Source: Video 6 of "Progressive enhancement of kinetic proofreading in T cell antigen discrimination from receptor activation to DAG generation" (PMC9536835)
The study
The authors use a light-controlled ligand and receptor to ask where in the T cell antigen signalling cascade ligand-binding lifetime is read out. Jurkat T cells express a synthetic receptor (zdk-CAR) whose ligand, LOV2, sits on a supported lipid bilayer. LOV2 is designed to bind the receptor in the dark and not under blue light. ICAM-1 on the bilayer provides light-independent adhesion.

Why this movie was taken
It is an example cell from the experiments in which ligand binding is acutely interrupted. The cell was activated on the bilayer for 3 min beforehand; strong blue light is on from the start of the movie. Left: fluorescently labelled LOV2. Right: the LAT biosensor (LAT-Halo; LAT is a signalling scaffold protein) in the same cell. Magenta circles are clusters tracked with TrackMate; only tracks that began before the blue light are included. Imaged by TIRF, one frame every 3 s; printed clock (MM:SS) 00:00 to 02:00. Scale bar 5 µm.

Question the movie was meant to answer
How do the LOV2 and LAT signals and their tracked clusters behave over time under blue light, and how do the two compare?

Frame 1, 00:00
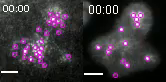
This Jurkat T cell is actively signalling, with ligand-bound receptors gathered into clusters and LAT assembled into scaffolds beneath the membrane. LOV2 on the fluid bilayer diffuses freely until the cell's zdk-CAR captures it, so bright LOV2 puncta mark places where bound receptors concentrate. From other work, engaged receptors of this type are phosphorylated by Lck and recruit ZAP-70, which phosphorylates LAT. Phosphorylated LAT then binds Grb2, SOS and PLCγ1, which crosslink it into condensed clusters that drive calcium and Ras signalling, while phosphatases continually oppose these steps.

After three minutes of activation, LOV2 is enriched under two main contact regions, with a smaller patch under a third lobe, and over two dozen clusters are tracked. LAT has 13 tracked clusters, set against a dimmer pool across the whole spread footprint. Eleven of the 13 lie within about 0.5 µm of a tracked LOV2 cluster, as expected if LAT assembles beside engaged receptors. The converse fails: more than half of the LOV2 clusters have no tracked LAT partner, so probably not every receptor cluster sustains a detectable LAT assembly. One LAT cluster at the cell's lower edge has no LOV2 near it.

Blue light has just begun, so this is essentially the bound state. It should release LOV2 from the receptor while ICAM-1 keeps the cell attached, testing whether LAT clusters need continuing ligand occupancy, and how quickly they disassemble without it.

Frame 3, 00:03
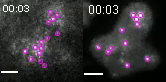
Receptor-ligand bonds are breaking within seconds of illumination, while most of the LAT scaffolds hold. Tracked LOV2 clusters fall from about 27 to 14. Losses are heaviest at the edges of both main contact regions, and the third lobe has lost its only track. Hazy LOV2 now surrounds the shrinking clusters, as expected if freed ligand is diffusing out along the fluid bilayer and has not yet dispersed. The surviving spots, mostly in the densest regions, probably started with more bound ligand or benefit from rebinding before LOV2 escapes.

LAT clusters drop only from 13 to 11, and faint LAT remains where the two tracks ended, so those assemblies may have weakened below detection rather than vanished. The lag makes sense: unbound receptors may keep their phosphates and ZAP-70 briefly, and the crosslinked LAT must still be dephosphorylated. The cell's footprint is unchanged, consistent with ICAM-1 holding it in place, so detachment does not explain the LOV2 loss.

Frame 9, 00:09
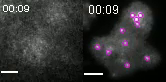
Ligand clustering has now collapsed, while the LAT scaffolds largely persist, so LAT assemblies can outlast the ligand clusters by at least several seconds. LOV2 tracks go from 14 to 4 to none, leaving only diffuse LOV2 under the two main contact regions. This is a loss of clustering more than of ligand: the haze still holds well over half of the LOV2 excess that the cell had gathered. In vitro, strong blue light shortens the LOV2-Zdk half-life towards half a second (PMC6488292), so slow first release is an unlikely cause. The haze is probably limited by diffusion out of a region several micrometres across, by repeated weak rebinding of lit LOV2, or both. The last tracked LOV2 clusters included two at the outer side of the larger region, which weakens my earlier idea that density protects clusters.

LAT falls only from 11 to 10 tracks. The one lost belonged to a close pair, and some LAT signal remains there. Several clusters outside the upper lobe are dimmer, suggesting that dephosphorylation is starting to outpace renewal. Most of the upper group stays bright, though its centres are near display saturation, which would hide a modest early loss. Residual receptor-bound ZAP-70, weak rebinding or LAT crosslinking could sustain the survivors; the movie cannot separate these. The footprint is nearly unchanged, so adhesion still holds.

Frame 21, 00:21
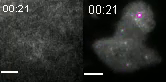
The LAT scaffolds are now coming apart, about ten seconds behind the ligand clusters. LAT tracks fall from 10 to 7, 5, 4 and then 1, passing half their starting number between 12 and 15 s, whereas LOV2 passed that point near 3 s. Such a delay fits a chain of reactions running down: receptors and ZAP-70 lose activity, then phosphatases strip LAT and its crosslinks fail.

Dimmer clusters outside the upper lobe mostly go first; the bright upper group lasts longest, then loses two of its three tracks in the final 3 s. Larger assemblies probably have more bonds to lose, and simply start further above the detection limit. Faint LAT puncta remain at several former sites, so scaffolds are weakened, not all gone. The diffuse LAT pool persists, arguing against bleaching or detachment.

The LOV2 haze is thinning but not gone: about 40% of the starting excess still lies under the main contact regions, while LOV2 on the bilayer outside the cell has risen. Freed ligand is therefore spreading away, more slowly than its clusters vanished. LAT is thus falling while some LOV2 is still over-represented beneath the cell, so diffuse ligand does not maintain the scaffolds. Contact area has shrunk by nearly a tenth, as the lower edge draws in and the side lobes become more pointed.

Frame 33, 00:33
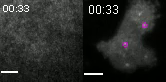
The original LAT scaffolds are still weakening, most of them now near the limit of detection, with no LOV2 clusters left to renew their signalling. The brightest upper cluster dims steadily from 21 to 30 s and is untracked by 33 s, though a faint punctum remains. The small cluster in the neck between the lobes fades almost completely. This gradual dimming fits LAT molecules leaving as phosphatases remove their crosslinking sites, rather than whole assemblies detaching at once.

Two circles are present at 33 s, but they mean different things. The central one, back from 27 s, sits on an original cluster that stayed visible throughout, so it marks a survivor crossing the threshold again. The one in the upper lobe sits on a weak punctum about 1.6 µm from the nearest original track. That punctum carried no circle during illumination until now and has held roughly the same brightness while its neighbours faded. It may have been tracked before the blue light and missed since, so it cannot be counted simply as a dimming scaffold.

Only about a fifth of the LOV2 excess remains as haze, so ligand recapture looks small. The cell remains attached, but its contact is down by about a fifth since illumination began: the side lobes draw in and the cleft below the upper lobe deepens. Weaker signalling to actin could contribute, though ordinary edge remodelling could too.

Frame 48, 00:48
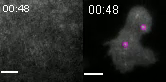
The LAT response has entered a slow tail in which most original clusters keep fading but one spot strengthens, while the cell withdraws its contact at its fastest rate so far. The central cluster goes untracked at 39 and 42 s but stays visible and is tracked again by 45 s, supporting threshold crossing rather than regrowth. The circled spot near the outer edge of the upper lobe behaves differently: it roughly doubles above its surroundings from 36 to 45 s, then eases slightly by 48 s. Simple dephosphorylation would not predict this. Local LAT condensation from leftover signalling, a LAT vesicle nearing the membrane, or LAT gathered by the retracting edge could each do so. With no LOV2 cluster present, ligand recapture is an unlikely cause. The brightest original upper cluster also persists, faint and untracked, whereas the puncta in the lower part of the cell nearly vanish by 48 s.

Contact area falls by nearly a quarter in these 15 s. The upper lobe retracts and rounds up, and one side lobe thins to a spike. Reduced LAT-dependent signalling could weaken actin-driven spreading and integrin activation, though ordinary motility remains possible. The diffuse LAT pool remains visible, so contact is shrinking, not lost.

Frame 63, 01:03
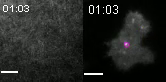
The LAT response has mostly run down, but a few spots persist and one seems to strengthen without clustered ligand. The central cluster looks brighter from 51 s and stays so through 63 s, though its tracking circle makes intensity hard to judge. Simple dephosphorylation would not predict this. A LAT-bearing vesicle moving closer to the membrane, deeper into the TIRF field, is one possibility; locally renewed LAT assembly is another. LOV2 remains close to even, so visible ligand re-clustering does not explain it.

The spot near the upper lobe's outer edge stays in place and is dimmer than at its recent peak. It is untracked at 57 s, tracked at 60 s and untracked again at 63 s, so it is hovering at threshold rather than lost. The brightest original upper cluster is still visible without a circle, and moves inward by over 1.5 µm as the lobe's tip retracts, so it probably travels with the membrane or its cortex. Faint puncta flicker in the lower body at 60 s, barely above the diffuse pool.

The upper lobe's tip withdraws by more than a micrometre and its edge becomes ragged, while the side lobes shorten slightly. Contact is shrinking more slowly than before, probably as actin-driven spreading weakens, but most of the remaining adhesion holds.

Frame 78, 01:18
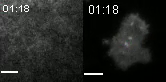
No tracked LAT cluster remains at 01:18, yet LAT still gathers into a few spots without visible LOV2 clusters. The central cluster stays tracked through 01:12, then loses its circle but remains visible as an irregular spot, so its signal has dropped out of the track rather than disappeared. The spot near the outer edge of the upper lobe blurs into the diffuse LAT pool from 01:12, consistent with LAT dispersing from it.

Just above the central cluster, a LAT punctum barely visible at 01:06 is clear by 01:09 and persists. It has no circle, as expected if it formed after illumination, though tracking could have missed it. Its quick rise does not identify it. In T cells responding to single ligands, LAT condenses abruptly and on average about 23 s after binding, sometimes up to a minute (PMC9718779), so late assembly from residual signalling is possible. A LAT-bearing vesicle nearing the membrane would look much the same. Not every late punctum should therefore be read as a surviving scaffold.

The withdrawal of contact has nearly paused, with area falling only a few per cent in these 15 s, so the cell is settling into a smaller footprint rather than detaching. The side lobes draw in slightly, while one spike leaves a LAT-containing tip patch almost separated from the main footprint, probably still adherent as the cell edge retracts.

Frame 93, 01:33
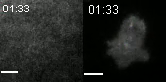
The last LAT assemblies are fading slowly rather than switching off, with no sign of ligand recapture. Tracks reappear at 01:24 on the central cluster and on a spot near the upper-lobe tip, then vanish by 01:27. My zero count at 01:18 was therefore another gap in tracking. The upper spot can be followed back without a break to the brightest of the original upper clusters. It has moved several micrometres inward with the retracting lobe, so that assembly has survived, much weakened, for a minute and a half. The central cluster becomes dimmer and more diffuse by 01:33, consistent with crosslinks being lost, whereas the upper spot remains distinct.

The late punctum above the central cluster fades by 01:24 and flickers weakly afterward. Such a brief appearance suits a vesicle passing through the TIRF field, but a short-lived LAT assembly is equally possible. LOV2 stays essentially even; its one circle, at 01:27, lies outside the cell footprint and is not evidence of recapture.

Contact shrinks again, by about an eighth. The upper tip extends a small protrusion at 01:24, then withdraws and rounds by 01:33. The nearly separated side patch rejoins the main footprint, so it was still part of the cell, and membrane dynamics clearly continue without clustered ligand.

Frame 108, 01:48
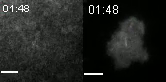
The central LAT structure keeps changing shape at one site, and what it is remains unresolved. It is compact and distinct at 01:39, elongated at 01:42 and dimmer by 01:45, and at 01:48 LAT appears there as a thin streak about 2 µm long. A LAT-bearing vesicle or tubule moving through the TIRF field could produce this; so could a membrane fold or several aligned spots, and one frame cannot decide. In Jurkat cells, vesicles carrying VAMP7, a partner of vesicular LAT, run along microtubules near the contact and switch between round and tubular forms (PMC5964120), so a carrier is plausible. My earlier reading of its dimming as crosslink loss was therefore too confident. The spot in the upper lobe does fade gradually from 01:39 into the diffuse LAT pool, as expected of a scaffold running down.

No LAT cluster carries a tracking circle at any point in this interval. LOV2 stays nearly even, with a faint grain under the cell at 01:48 no stronger than flicker, so there is no convincing recapture.

The cell fills the cleft between its upper lobe and one side lobe while the opposite side lobe shortens slightly, and its total contact area no longer changes. It is therefore redistributing contact rather than withdrawing, probably through continuing actin-driven spreading on ICAM-1.

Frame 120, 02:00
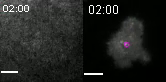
The cell ends the two minutes with its LAT response almost fully run down but not quite zero: one pre-existing central cluster is still tracked, with no sustained LOV2 clustering to support it. The streak is gone by 01:51, leaving a compact spot near its lower end and a dimmer neighbour beside it. Both remain to 02:00, and the compact one regains its circle at 01:57. It lies where the original central cluster lay, so the streak may have been a passing tubule or membrane fold beside a persistent LAT structure, which could be a residual scaffold or a docked vesicle. The upper-lobe survivor is now barely visible. A faint LOV2 grain at 01:57 lasts one frame.

Over the movie, then, LOV2 clusters halve by about 3 s and vanish by 9 s, while LAT halves between 12 and 15 s and leaves a weak, intermittent tail. Diffuse LOV2 under the cell drains more slowly than its clusters, over some tens of seconds. LAT scaffolds therefore outlast clustered ligand only briefly, and fall while some unclustered ligand is still concentrated beneath the cell.

Contact area has stopped shrinking, at well under half of its starting value. The upper lobe narrows while one lower lobe extends slightly, so the attached cell still remodels its contact.

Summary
Zdk-CAR captures mobile LOV2 on the bilayer. From other work, engaged receptors recruit ZAP-70, which phosphorylates LAT; adaptors then crosslink LAT into clusters, while phosphatases oppose this. At 00:00 the cell holds about 27 tracked LOV2 clusters and 13 LAT clusters, 11 of which lie beside a LOV2 cluster.

Under blue light, LOV2 clusters fall to 14 at 00:03, 4 at 00:06 and none at 00:09. They leave a haze that drains more slowly, with about 40% of the starting excess at 00:21 and a fifth at 00:33, while LOV2 outside the cell rises. LAT responds later: 10 tracked clusters remain at 00:09 and one at 00:21, with half lost between 00:12 and 00:15. This order fits ligand release followed by receptor inactivation and LAT dephosphorylation, though neither reaction is imaged.

After that, LAT tracks number zero to two, repeatedly lost and regained near the detection limit, and one central spot is still tracked at 02:00. Diffuse LAT persists, so detachment does not explain the cluster loss. The cell remains attached, presumably through ICAM-1. Its contact area falls by more than half, fastest between 00:33 and 00:48, and levels off from about 01:33.

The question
LOV2 and LAT clusters both collapse, with ligand first. LOV2 halves by about 00:03 and is gone by 00:09; LAT halves between 00:12 and 00:15, is almost gone by 00:21, and leaves a weak, intermittent tail. The brightness of the original spots gives the same order: about 4 to 5 s for LOV2 and 12 s for LAT. The movie answers this clearly for the order and approximate delay in this cell: 00:00 to 00:09 shows the loss of ligand clusters, 00:09 to 00:21 the LAT decay, and 00:33 to 02:00 the tail. Only the clusters vanish this quickly; diffuse LOV2 under the cell takes tens of seconds to even out. The movie only partly shows that LAT needs continued binding, because there is no dark control and clusters formed after illumination are not counted. The study's Video 3 supports that need, since LAT clusters return in the dark and fall again under blue light. Its Video 5 gives an intermediate Zap70 half-time of about 6 to 9 s in another cell. Frames every 3 s, near-saturated bright spots and separate detection thresholds limit the rates, and one cell cannot show which signalling step sets the delay.

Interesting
1. Most LAT clusters have a LOV2 partner, but most LOV2 clusters have no LAT partner. At 00:00 only two of the 13 LAT clusters lie more than 0.5 µm from tracked LOV2, including one at the cell's lower edge. The brightest upper-lobe LAT cluster outlasts most others and can be followed, fading and moving inward, past 01:30. LAT assemblies may differ in ligand dependence or crosslinking. Sure of the pairing, unsure of the cause. Test: relate each cluster's lifetime to its starting LOV2, LAT and Grb2.

2. Some LAT spots strengthen after ligand clusters are gone: one near the upper lobe's edge roughly doubles from 00:36 to 00:45, the central one brightens from 00:51, and an untracked punctum appears by 01:09. These could be vesicles or late assemblies; elsewhere LAT condenses abruptly, on average about 23 s after single-ligand binding (PMC9718779). Sure of the brightening of the first and third, less of the central one, unsure of identity. Test: image LAT with Grb2 and a vesicle marker, with and without a Src-kinase inhibitor.

3. The contact narrows from about 19 to 12 µm between 00:00 and 02:00, mostly after LAT clusters are lost. Loss of ligand-driven signalling to actin or integrin is the likely cause: in Video 3 the LAT-bright footprints shrink by about half under blue light and expand again in the dark, and earlier work with this receptor found larger increases in spreading with longer ligand binding (PMC6488292). Blue light itself is not excluded. Sure of the shrinkage, moderately sure of the cause. Test: image F-actin and LFA-1, comparing dark cells and illuminated cells with a light-insensitive ligand.

